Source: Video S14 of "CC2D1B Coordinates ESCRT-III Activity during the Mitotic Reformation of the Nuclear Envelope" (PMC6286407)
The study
The authors use human cell lines to test what CC2D1B, a protein that binds ESCRT-III subunits, does while the nuclear envelope re-forms around the separated chromosomes at the end of cell division. They silence genes with siRNA and film tagged proteins in living cells.

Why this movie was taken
It looks at Spastin, an enzyme that severs microtubules. HCT116 cells stably express GFP-Spastin M87 (green) and the chromatin marker H2B-mCherry (red/orange). Three clips play one after another: control siRNA (labelled siCtrl), CC2D1B siRNA (from about 8 s of playback), and siRNA against CHMP7, an ESCRT-associated protein (labelled siCHMP7, from about 17 s of playback). Spinning disk confocal imaging, one image every 15 s within each clip. The two frames checked carry no clock or scale bar. Each clip shows different cells, so time does not run on from one clip to the next.

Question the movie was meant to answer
Where and when does GFP-Spastin signal appear relative to the chromatin as cells divide, and does this differ between the three siRNA treatments?

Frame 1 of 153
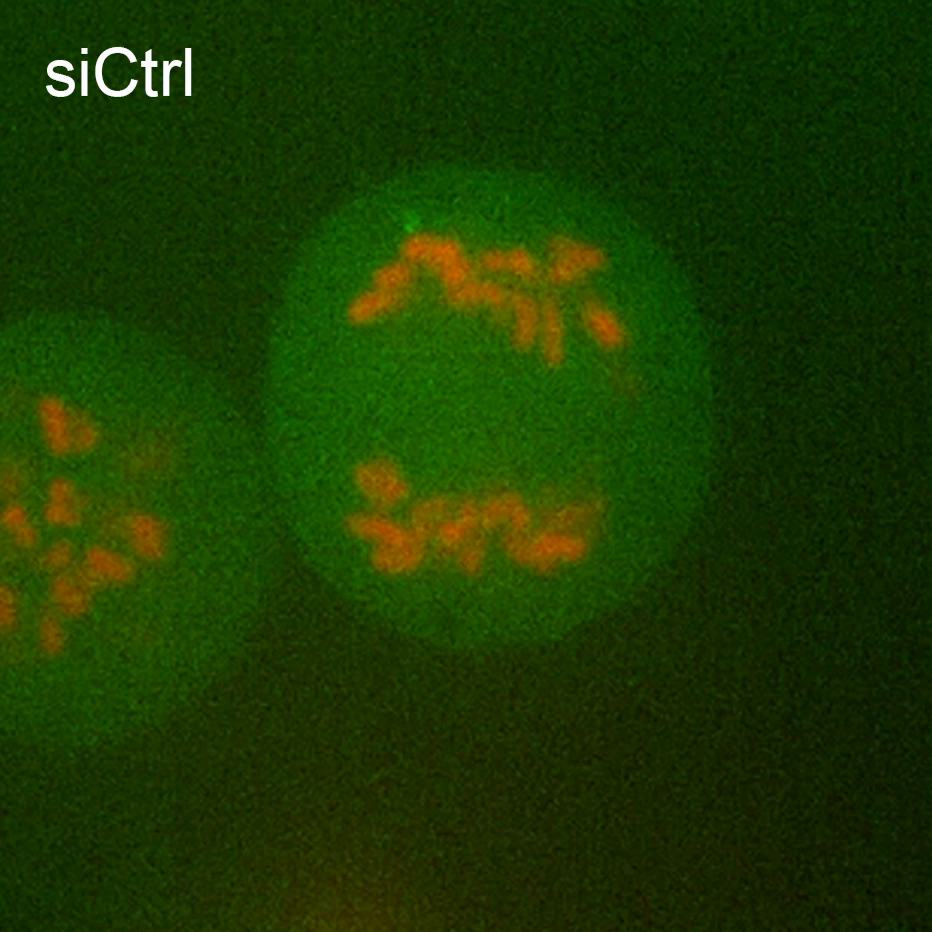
The control cell is in anaphase, before its nuclear envelope has visibly begun to re-form. Its H2B-mCherry-marked chromosomes have parted into two sets, with individual arms still distinct and some trailing toward the midzone, and the cell is round with no cleavage furrow.

In human cells, ER-derived membrane next wraps each chromatin mass, but spindle microtubules still attached to the chromosomes leave gaps in it. From other work, CHMP7 brings ESCRT-III to these gaps. ESCRT-III polymers help seal the membrane and recruit Spastin, an AAA ATPase that binds ESCRT-III through its MIT domain and cuts microtubules, so that severing and sealing can be coupled. The M87 form lacks the N-terminal membrane hairpin, so it should be largely soluble until recruited. Removing CHMP7 tests whether recruitment needs this adaptor; removing CC2D1B, which binds ESCRT-III subunits, tests whether it controls the timing or place.

GFP-Spastin is now spread through the cytoplasm, with no foci or rim on either chromosome set, as expected if its docking sites have not yet assembled. One small spot lies poleward of one set, possibly a centrosome or a vesicle. The neighbouring cell's scattered chromosomes suggest mitosis too, but its stage is unclear in this plane.

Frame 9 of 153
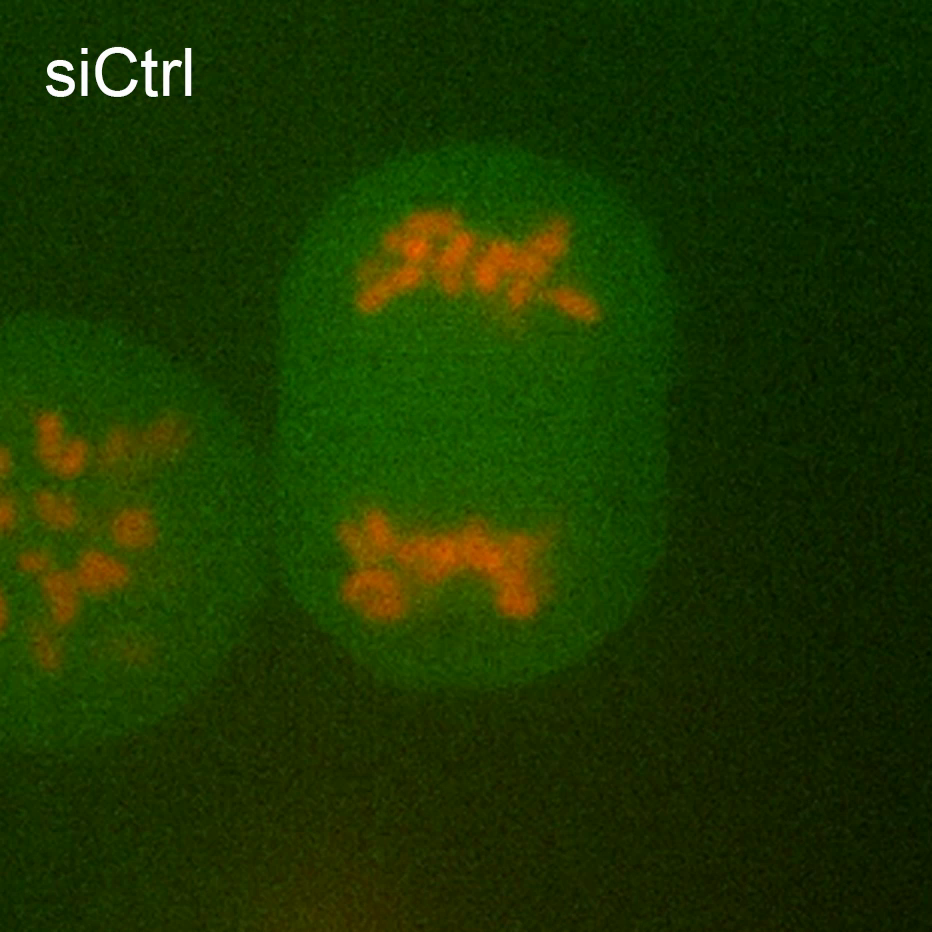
The control cell is still driving its chromosomes apart in anaphase, and it has not yet recruited detectable Spastin to them. The two H2B-mCherry sets move farther apart while the cell lengthens along the spindle axis and narrows across it, its flanks flattening without a furrow. This fits anaphase B: midzone microtubules probably slide apart while cortical motors pull on the poles, and equatorial actomyosin may be starting to narrow the cell. The arms that trailed from one set have been drawn in, and both sets are more compact, which should leave a more continuous surface for ER membrane to wrap.

GFP-Spastin stays diffuse, with no rim or foci on either set, so chromosome separation alone does not bring it there. The small poleward spot has faded from view; it may simply have left the focal plane, so its identity stays open. The neighbour's chromosomes shift slightly but remain scattered, without visible segregation in this plane.

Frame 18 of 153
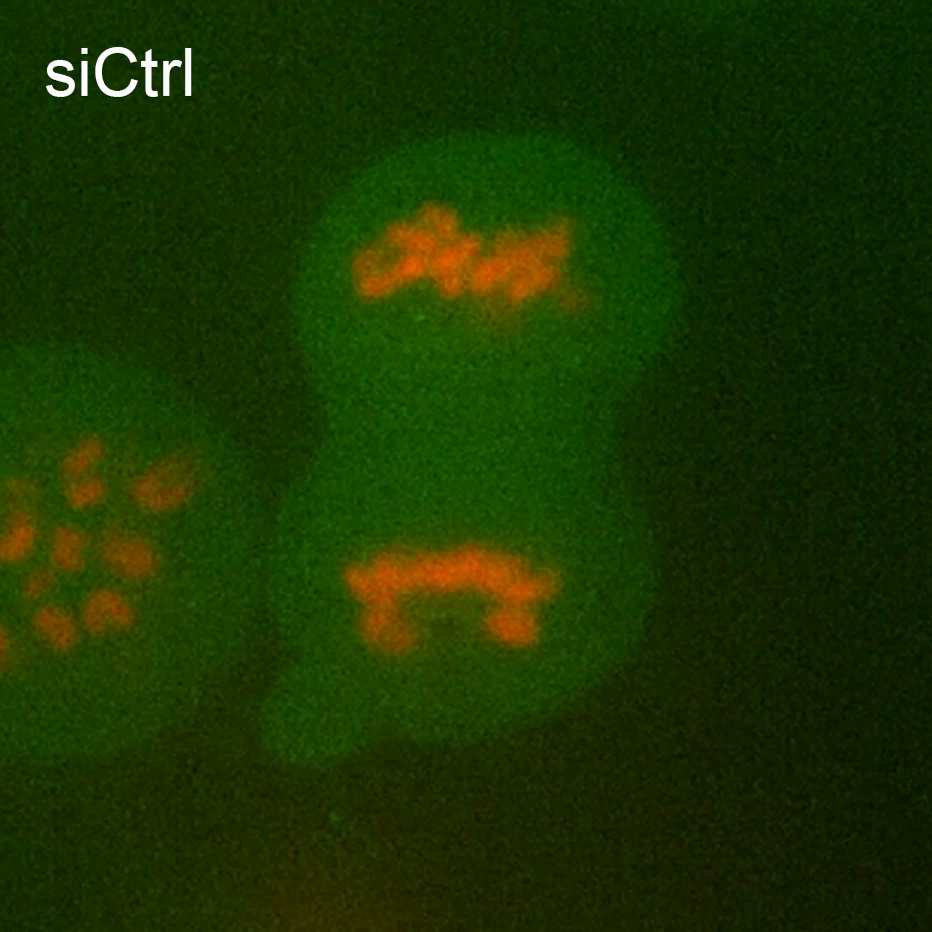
The control cell has begun cytokinesis, while its chromosomes still show no Spastin recruitment. A furrow now indents both flanks midway between the chromosome sets. It probably reflects RhoA activation by midzone-associated centralspindlin and Ect2, which drives an actomyosin ring. One pole pushes out a bleb, largely retracts it, then forms another beside it. Furrow contraction probably raises cytoplasmic pressure, and the polar cortex gives way where it is weakest; such blebs are thought to vent that pressure.

The sets move only slightly farther apart, so segregation is slowing as the furrow deepens. Each set packs more tightly: one has merged into a smooth, continuous plate whose ends curve poleward, probably around the spindle pole, while the other stays lumpier. This compaction gives ER membrane a single mass to enclose rather than separate arms.

GFP-Spastin remains diffuse, without a rim or convincing foci at either set, so furrow onset precedes its detectable recruitment here. The neighbour's chromosomes shift but do not visibly segregate.

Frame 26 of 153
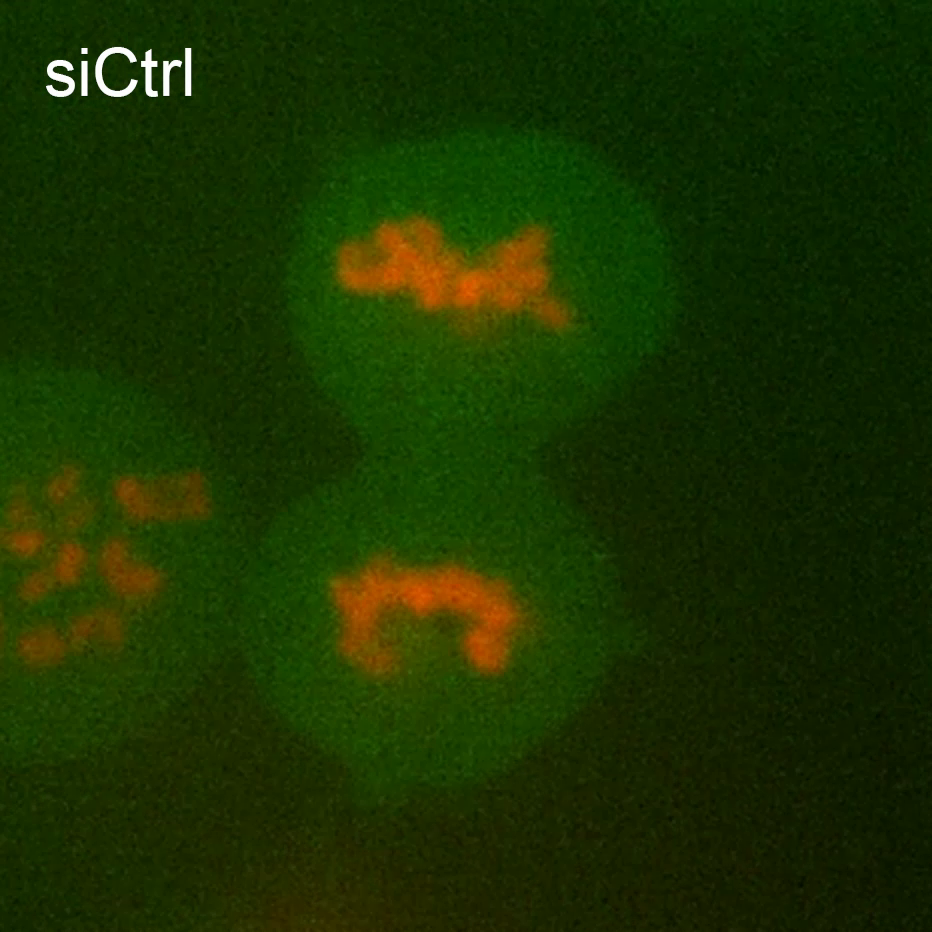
The control cell is closing its cleavage furrow steadily, and Spastin still has not gathered on the chromosomes. The cytoplasmic bridge between the daughters narrows to roughly two-thirds of its earlier width, while the chromosome sets hardly separate further. The actomyosin ring is therefore doing most of the reshaping now, with spindle elongation nearly finished. The polar bleb retracts and smaller, brief ones appear elsewhere on the same daughter, so the cortex there probably reseals as actin and myosin reassemble under the detached membrane.

The chromatin continues to consolidate. One set curls from a plate into a horseshoe opening poleward, probably around the centrosome and its remaining microtubules, and the other fuses into a lumpier bent mass with one arm protruding toward the midzone. In other work, spindle microtubules crossing the forming envelope near this core are where ESCRT-III concentrates. GFP-Spastin nevertheless stays diffuse there and in the narrowing bridge, so if docking sites exist, they hold too little Spastin to detect.

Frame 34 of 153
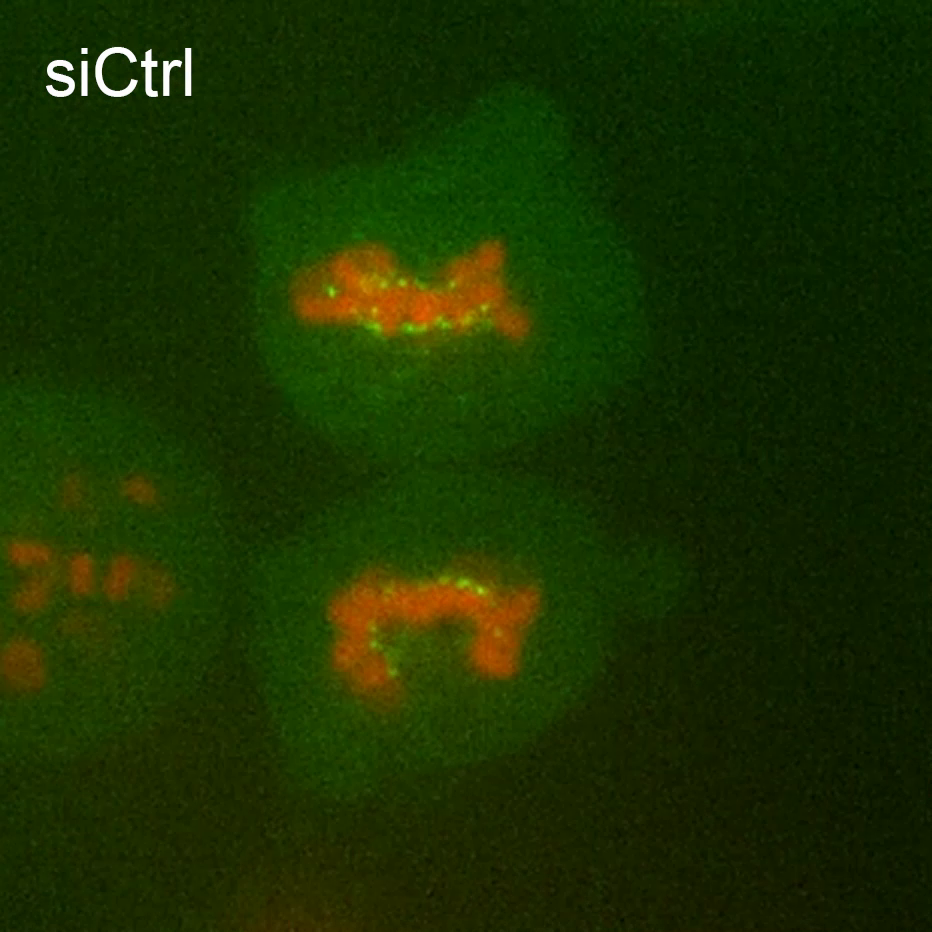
The control cell now recruits Spastin to both chromosome sets, as its furrow finishes closing. A few faint GFP-Spastin foci appear first on the pole-facing hollow of one set and the midzone-facing surface of the other. Within several images they multiply and brighten into beaded rows on both faces of each set. The near-synchrony between daughters suggests a shared cell-cycle cue, probably falling Cdk1 activity, permitting ESCRT-III assembly.

Foci concentrate along the central stretch of each chromatin mass and inside the horseshoe, and are sparse at the outer ends. Separate dots rather than an even rim fit local docking at ESCRT-III-rich gaps where spindle microtubules pierce the new envelope. Membrane and microtubules are unlabelled, so sealing and severing remain inferred.

The cytoplasmic bridge narrows until the daughters look separate in this plane, without visible Spastin there. Large polar blebs continue on both daughters, while the neighbour's chromosomes remain scattered without Spastin foci, consistent with recruitment being specific to mitotic exit.

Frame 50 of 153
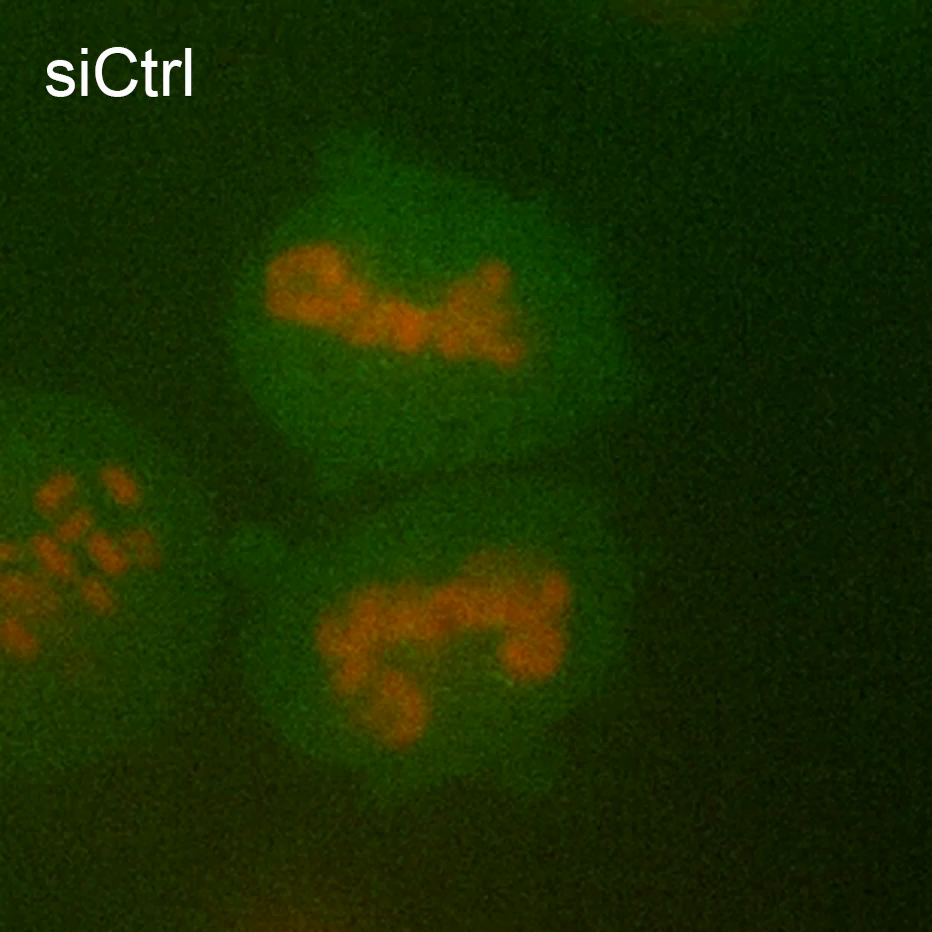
The control cell finishes its Spastin episode: recruitment is a brief pulse that ends almost together in both daughters. GFP-Spastin foci first crowd into the central chromatin and the pole-facing hollows. The rows facing the former midzone thin out early, while a few foci persist on the polar side, then fade until none is clear. If each movie frame is one image, this clearance takes about three to four minutes.

Diffuse GFP-Spastin remains in the cytoplasm, so bleaching alone is an unlikely cause. Spastin probably lets go as gaps close and VPS4, the ATPase that dismantles ESCRT-III, removes its docking sites. Late polar foci fit microtubule bundles near the spindle pole being cleared last, although neither microtubules nor sealing is visible.

The H2B-mCherry masses broaden slightly and dim, consistent with early decondensation, though bleaching may contribute. They keep their bent, lobed shapes, so Spastin leaves well before the nuclei round up. Small blebs continue, and the neighbour's chromosomes remain scattered without foci.

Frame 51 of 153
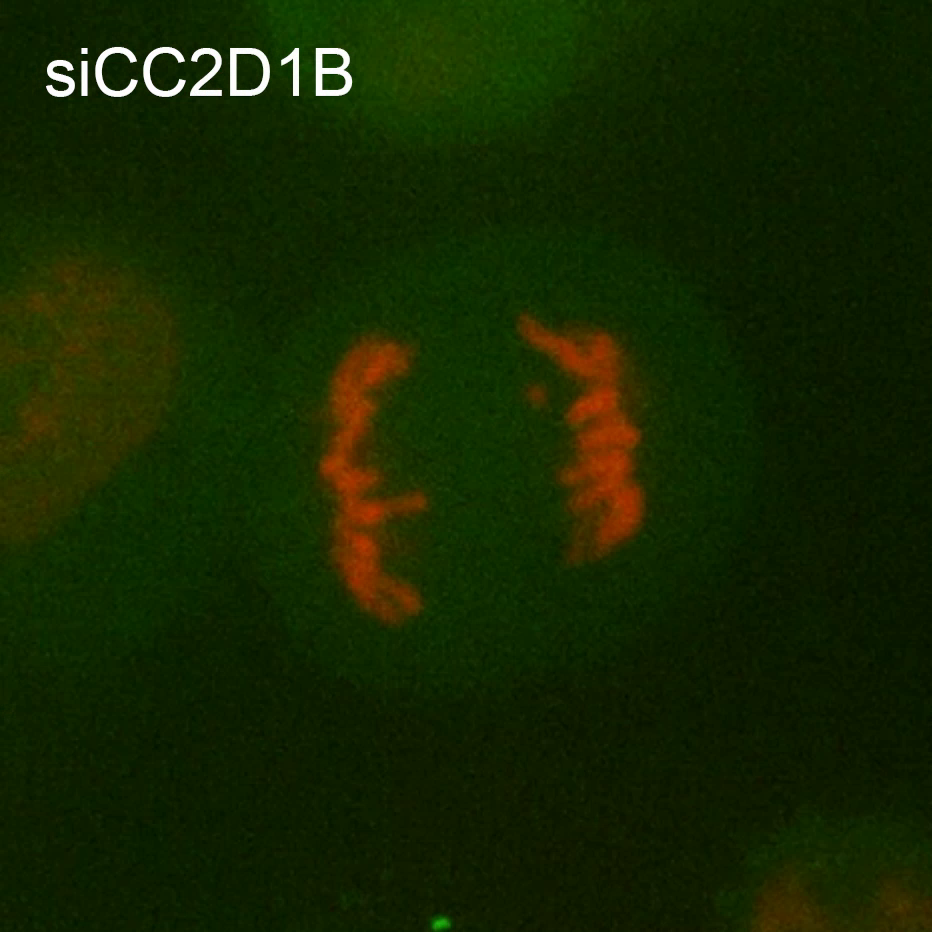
A new cell, depleted of CC2D1B, is in anaphase and has not yet recruited detectable Spastin to its chromosomes. Its two H2B-mCherry sets have separated without an obvious chromatin bridge, so this cell has at least entered segregation without CC2D1B's full supply. Individual arms still trail toward the midzone, and one small chromatin spot lies just inside one set, probably an arm crossing the focal plane, though a lagging fragment is possible. The cell is still rounded with no clear furrow, close to the control's starting stage.

GFP-Spastin is diffuse and fainter than in the control cell, so timing and location of foci will be safer to compare than brightness. CC2D1 proteins bind CHMP4-type ESCRT-III subunits and, in other work, are thought to limit or regulate their polymerization. Losing CC2D1B could therefore make docking sites form early, late or in the wrong place; none is visible yet.

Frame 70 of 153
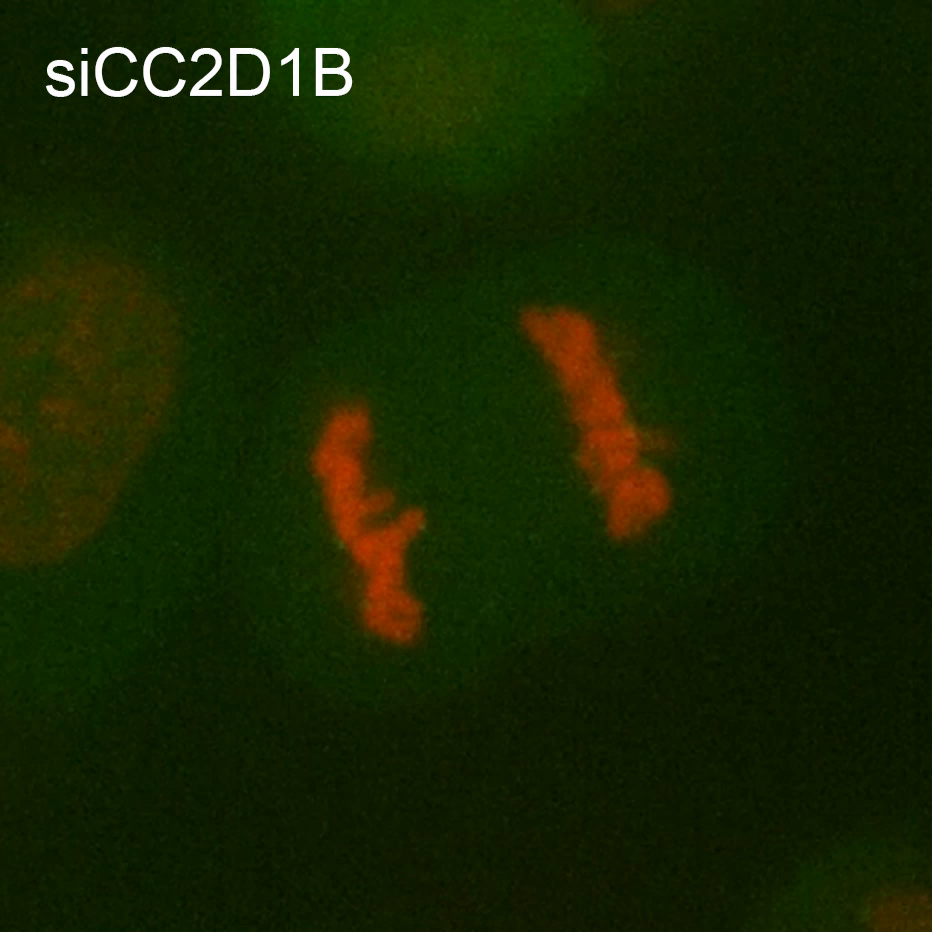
The CC2D1B-depleted cell moves through late anaphase, compacts its chromosomes, and begins to dock Spastin in the last few images. Both H2B-mCherry sets lose most of their separate arms and merge into narrower, more continuous plates, so they are becoming single masses for membrane to enclose. The small chromatin spot disappears early, favouring an arm crossing the focal plane over a persistent lagging fragment. One set keeps a stout arm pointing toward the midzone; the other shows a poleward protrusion, perhaps a chromosome still pulled by its kinetochore fibre.

The two sets shift in opposite directions as the division axis turns, probably through uneven pulling on astral microtubules at the cortex. Their spacing changes little in this plane. The cell becomes more oblong and its flanks flatten, narrowing its waist to about nine-tenths of the starting width, so equatorial contraction is only starting.

GFP-Spastin stays diffuse until about four and a half minutes into the clip, if each movie frame is one image. A few faint foci then appear on the chromatin, on the poleward face and beside the midzone-facing arm. The control had none at this furrow depth, so recruitment already looks early relative to cytokinesis, though so few faint foci leave the exact onset uncertain.

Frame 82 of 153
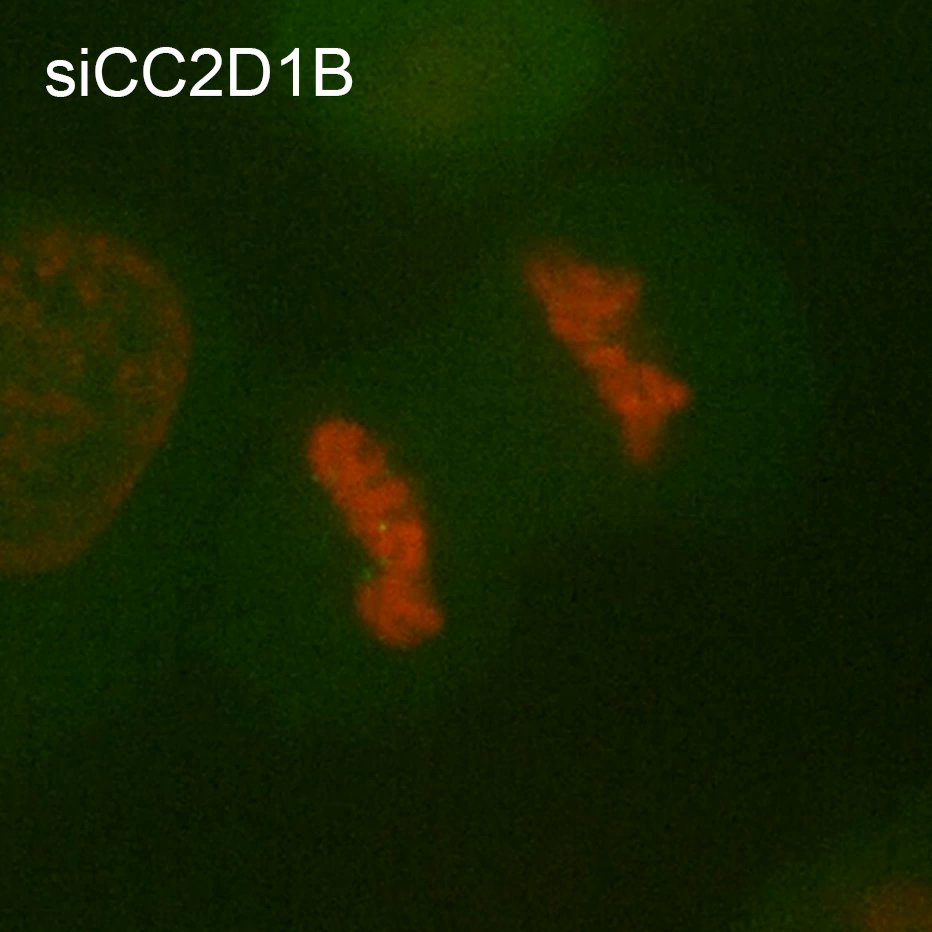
The CC2D1B-depleted cell builds its Spastin pulse while its furrow is still shallow. GFP-Spastin foci multiply within about a minute on both faces of both chromosome sets, when the waist is still some four-fifths of its starting width; in the control the first foci came with only about a third of that width left. The furrow visibly deepens during and after this recruitment. This fits CC2D1B normally restraining ESCRT-III assembly, so that docking sites form too early without it. However, this furrow is also late, starting well after the control's at a similar chromosome separation, so part of the mismatch is slow cytokinesis.

The foci look faint and sparse beside the control's beaded rows, but the reporter is weak here. Scaled to the cytoplasmic GFP-Spastin, their peak number and total intensity are about the same as the control's, so reduced docking is not shown. They then thin out. One set loses clear foci, while the other keeps a few, near a pole-facing notch.

One chromatin mass becomes a thick, continuous rod; the other narrows centrally between two poleward lobes, perhaps around spindle microtubules. Whether these are severed is not visible. The neighbour, its nucleus still intact, shows no foci.

